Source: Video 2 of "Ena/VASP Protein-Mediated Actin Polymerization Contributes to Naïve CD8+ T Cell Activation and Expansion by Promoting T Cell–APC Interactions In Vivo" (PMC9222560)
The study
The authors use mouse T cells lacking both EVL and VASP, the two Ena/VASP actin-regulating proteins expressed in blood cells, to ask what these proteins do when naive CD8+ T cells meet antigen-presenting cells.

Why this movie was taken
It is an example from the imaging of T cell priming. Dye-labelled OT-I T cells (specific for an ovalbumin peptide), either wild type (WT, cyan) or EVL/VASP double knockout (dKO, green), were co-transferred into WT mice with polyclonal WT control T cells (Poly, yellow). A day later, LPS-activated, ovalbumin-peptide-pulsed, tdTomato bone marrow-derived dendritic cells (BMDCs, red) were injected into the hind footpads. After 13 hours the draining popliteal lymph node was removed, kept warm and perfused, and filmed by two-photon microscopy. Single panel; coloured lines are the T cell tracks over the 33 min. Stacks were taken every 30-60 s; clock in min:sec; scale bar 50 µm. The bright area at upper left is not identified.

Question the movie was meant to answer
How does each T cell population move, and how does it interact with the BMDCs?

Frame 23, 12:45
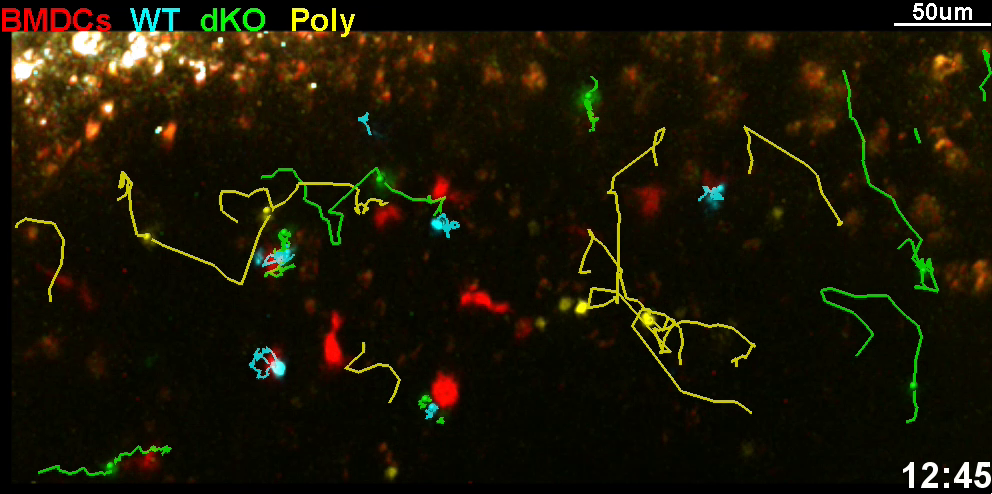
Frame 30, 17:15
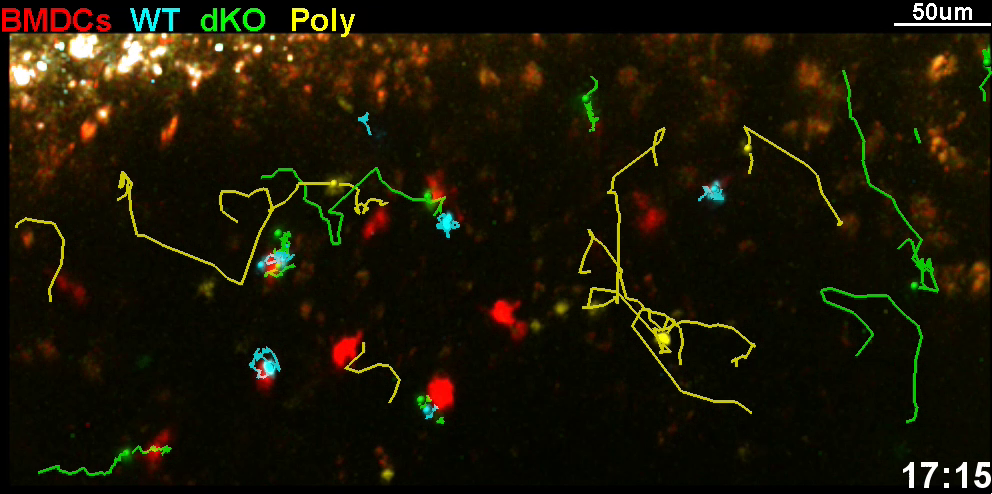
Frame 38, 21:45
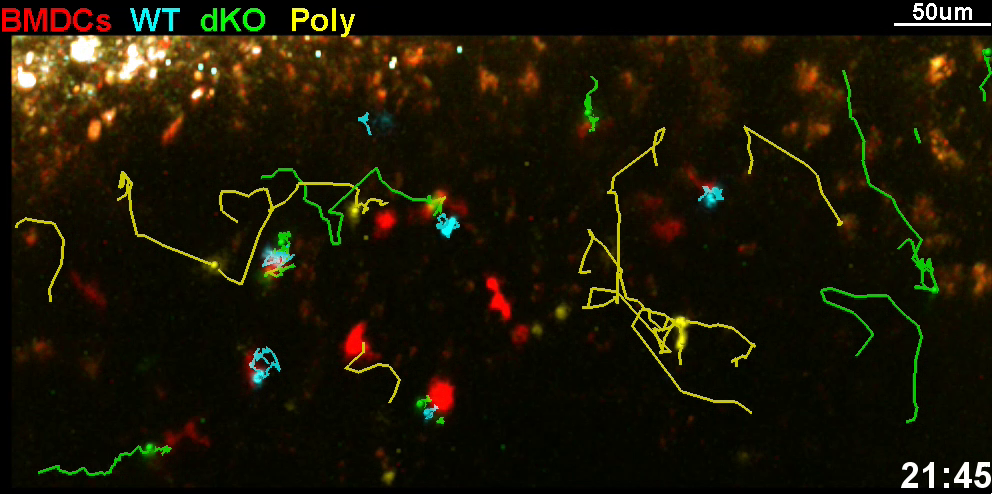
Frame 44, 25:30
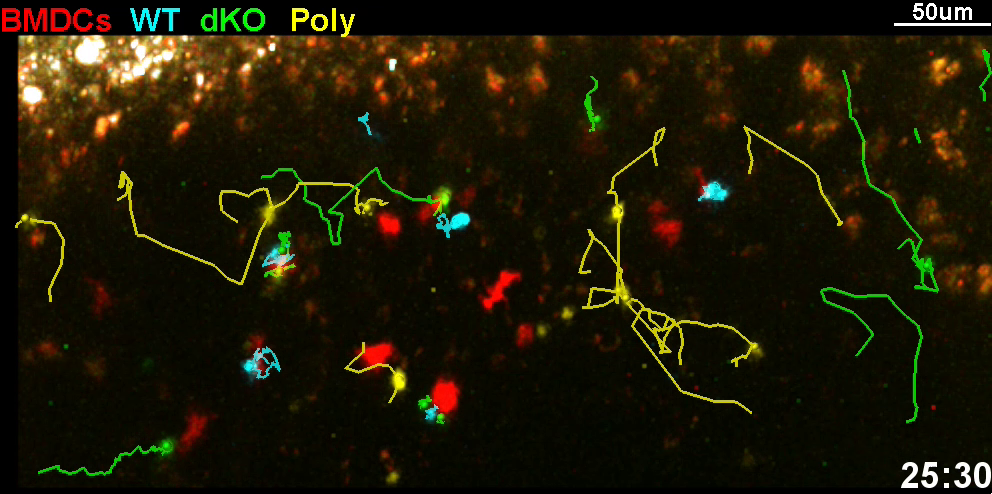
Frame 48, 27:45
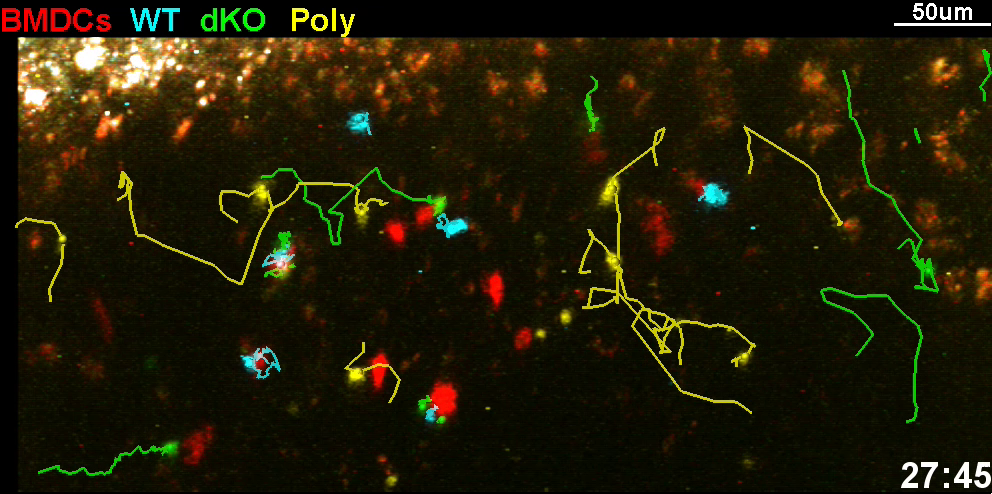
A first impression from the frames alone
A WT T cell makes a nearly complete one-way orbit with its BMDC. Seen: the cell is at the top of its confined area at 09:45-10:30, on the right side at 12:45-13:30, at the bottom at 19:30-21:45, on the left at 25:30-27:00, and back near the top at 32:15-33:00. Its track forms an open ring about 12 µm across, and BMDC signal shifts to different sides of the cell. The notes called this back-and-forth sliding; followed through the movie it looks like one slow loop, about 1.5-2 µm/min. Inference: a persistent kinapse circling the dendritic cell, or a pair rotating about a common centre. A cell that circles could sample much of a BMDC surface while being scored as arrested. One loop could still be a confined random walk.

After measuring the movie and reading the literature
A T cell loops along with its dendritic cell
In one mouse lymph node movie, 1 of 12 measured T cell tracks made a full, mostly one-way loop 12 µm across in half an hour beside a dendritic cell that was itself moving, though a chance loop cannot be ruled out.

Most T cells that find antigen on a dendritic cell here stay within a few micrometres. The first reader picked one wild-type cell whose confined track is a ring and asked whether it orbits its dendritic cell. What cannot be tested comes first: the movie is a projection, so depth, the contact itself and the cause of the motion are out of reach, and too few clean cells exist to compare wild type with knockout.

The ring is there, in 1 of 12 tracks measured. After removing 12 repeated frames and landmark drift, the T cell follows a circle of 6.2 µm radius and turns 387° clockwise between 03:45 and 33:00, with 33 of 39 smoothed steps one way and a brief reversal at 13:30-15:45. It moves at 2-2.5 µm/min, and 44% of its steps are below the paper's arrest cut-off. Drift does not make it: correcting drift makes the loop slightly cleaner.

Neither of the reader's two explanations fits well. The dendritic cell is no fixed post: its motion supplies about half of the relative turning. The two do not look like a spinning dumbbell either: the dendritic cell mostly sits ahead of the T cell on the same loop, and its long axis does not turn with the pair. T cell position matches dendritic cell position 2-3 min earlier (r about 0.87, against about 0.6 without lag) in every segmentation tried; the other three usable pairs show no lag. The simplest description is a T cell trailing a moving partner. Pursuit is inferred: on a loop a lag is only a phase offset, dendritic cell steps away from the T cell are not reliably above zero, and the dendritic cell winds only 161° about its own centre.

Chance remains the main rival. The swept area is rare for a walk without step persistence (p 0.00005), but p rises to 0.10 with strong persistence and is about 0.05 when size-normalised. Winding-number tests are not significant, the relative sign flip gives p 0.051, and the cell was chosen by eye. Video 3 shows no ring in 6 tracks; one pair there turns mostly the other way, with ambiguous steps.

The paper shows the ring in Figure 3A without comment and reports speed, arrest and contact time, with kinapses mentioned only in general. NK cells making several laps round a target are published, as is crawling within lasting contacts by naive CD8 cells. This is at most one modest new example of known motile scanning, with a practical caution: steps counted as arrest can add up to a tour of the partner.

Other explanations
1. Chance loop of a persistent confined random walk, about 0.33. For: p 0.03-0.10 with moderate step persistence, about 0.05 when size-normalised; three winding-number tests not significant; relative-angle sign flip p 0.051; 1 of 12 tracks, chosen by eye. Against: 33 of 39 smoothed steps one way, close fit to a circle.
2. Orbit around a stationary BMDC (reader's first reading), about 0.05. Against: BMDC motion gives about half of the relative turning.
3. Pair rotating rigidly about a common centre (reader's second reading), about 0.07. Against: the BMDC leads T by some 15-70° for most of the time and is not opposite it; its long axis does not track the pair direction (median misalignment 40°, 30% within 30° against 33% expected by chance). The BMDC outline is coarse, so partial joint rotation stays possible.
4. Residual drift or tissue wobble, 0.03. Against: checks.
5. Tracking, overlay or bleed-through artefact, 0.02. Against: visible in raw crops; stable with T pixels removed from the red channel.

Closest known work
Nearest: PMC3945532 (opened). Activated human NK cells in microwells do "motile scanning"; Figure 5A shows one moving "several laps around the target cell". Same: a lymphocyte circling its partner during a lasting conjugate, at similar speed. Differs: NK cell, in vitro, cell-line target. Left as new: one possible example for a CD8 T cell with a moving dendritic cell in a lymph node.

PMC5775504 (opened): naive CD8 T cells keep kinapse motility on cell-sized stimulatory spots for hours; it lists literature examples of crawling in T-DC conjugates in situ and says in situ imaging cannot resolve the mode. Differs: 2D printed spots.

PMC6743022 (opened): kinapse- and synapse-like speeds in lymph nodes; no orbit in the passages read.
PMC6682365 (opened): OT-II arrest on injected BMDCs; no circling in the passages read.
PMC5501581 (opened): stable CD8-DC contacts in spleen; no circling in the passages read.

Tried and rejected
Stationary-BMDC orbit: not supported, the BMDC moves as much. Rigid doublet: not supported. Drift: rejected; upper-left landmarks registered unreliably (jumps up to 15 µm) and were not used. WT versus dKO: not testable, too few clean on-BMDC cells. 3D angle, which the reader asked for: not testable in a projection.

Went against the reading: winding-number tests p 0.07-0.70; relative sign flip p 0.051; persistent-walk p up to 0.10 and size-normalised p about 0.05; BMDC net winding only -161°; BMDC steps away from T not reliably above zero; no ring in Video 3; nominal swept-area p of 0.021 and 0.007 in two Video 3 tracks without a ring, which shows that such values occur among ordinary tracks.

Not used: in a check WT2 and WT3 were seeded off the cell at the first frame, WT2 is discarded, and the area/pi r² column was not mean-centred. Video 3 pair a: net about +750-830° includes two steps over 90°, and a looser reading by eye of a check gave about +195°, so its size is not trusted.

Searches found no direct report of circling T-DC pairs.

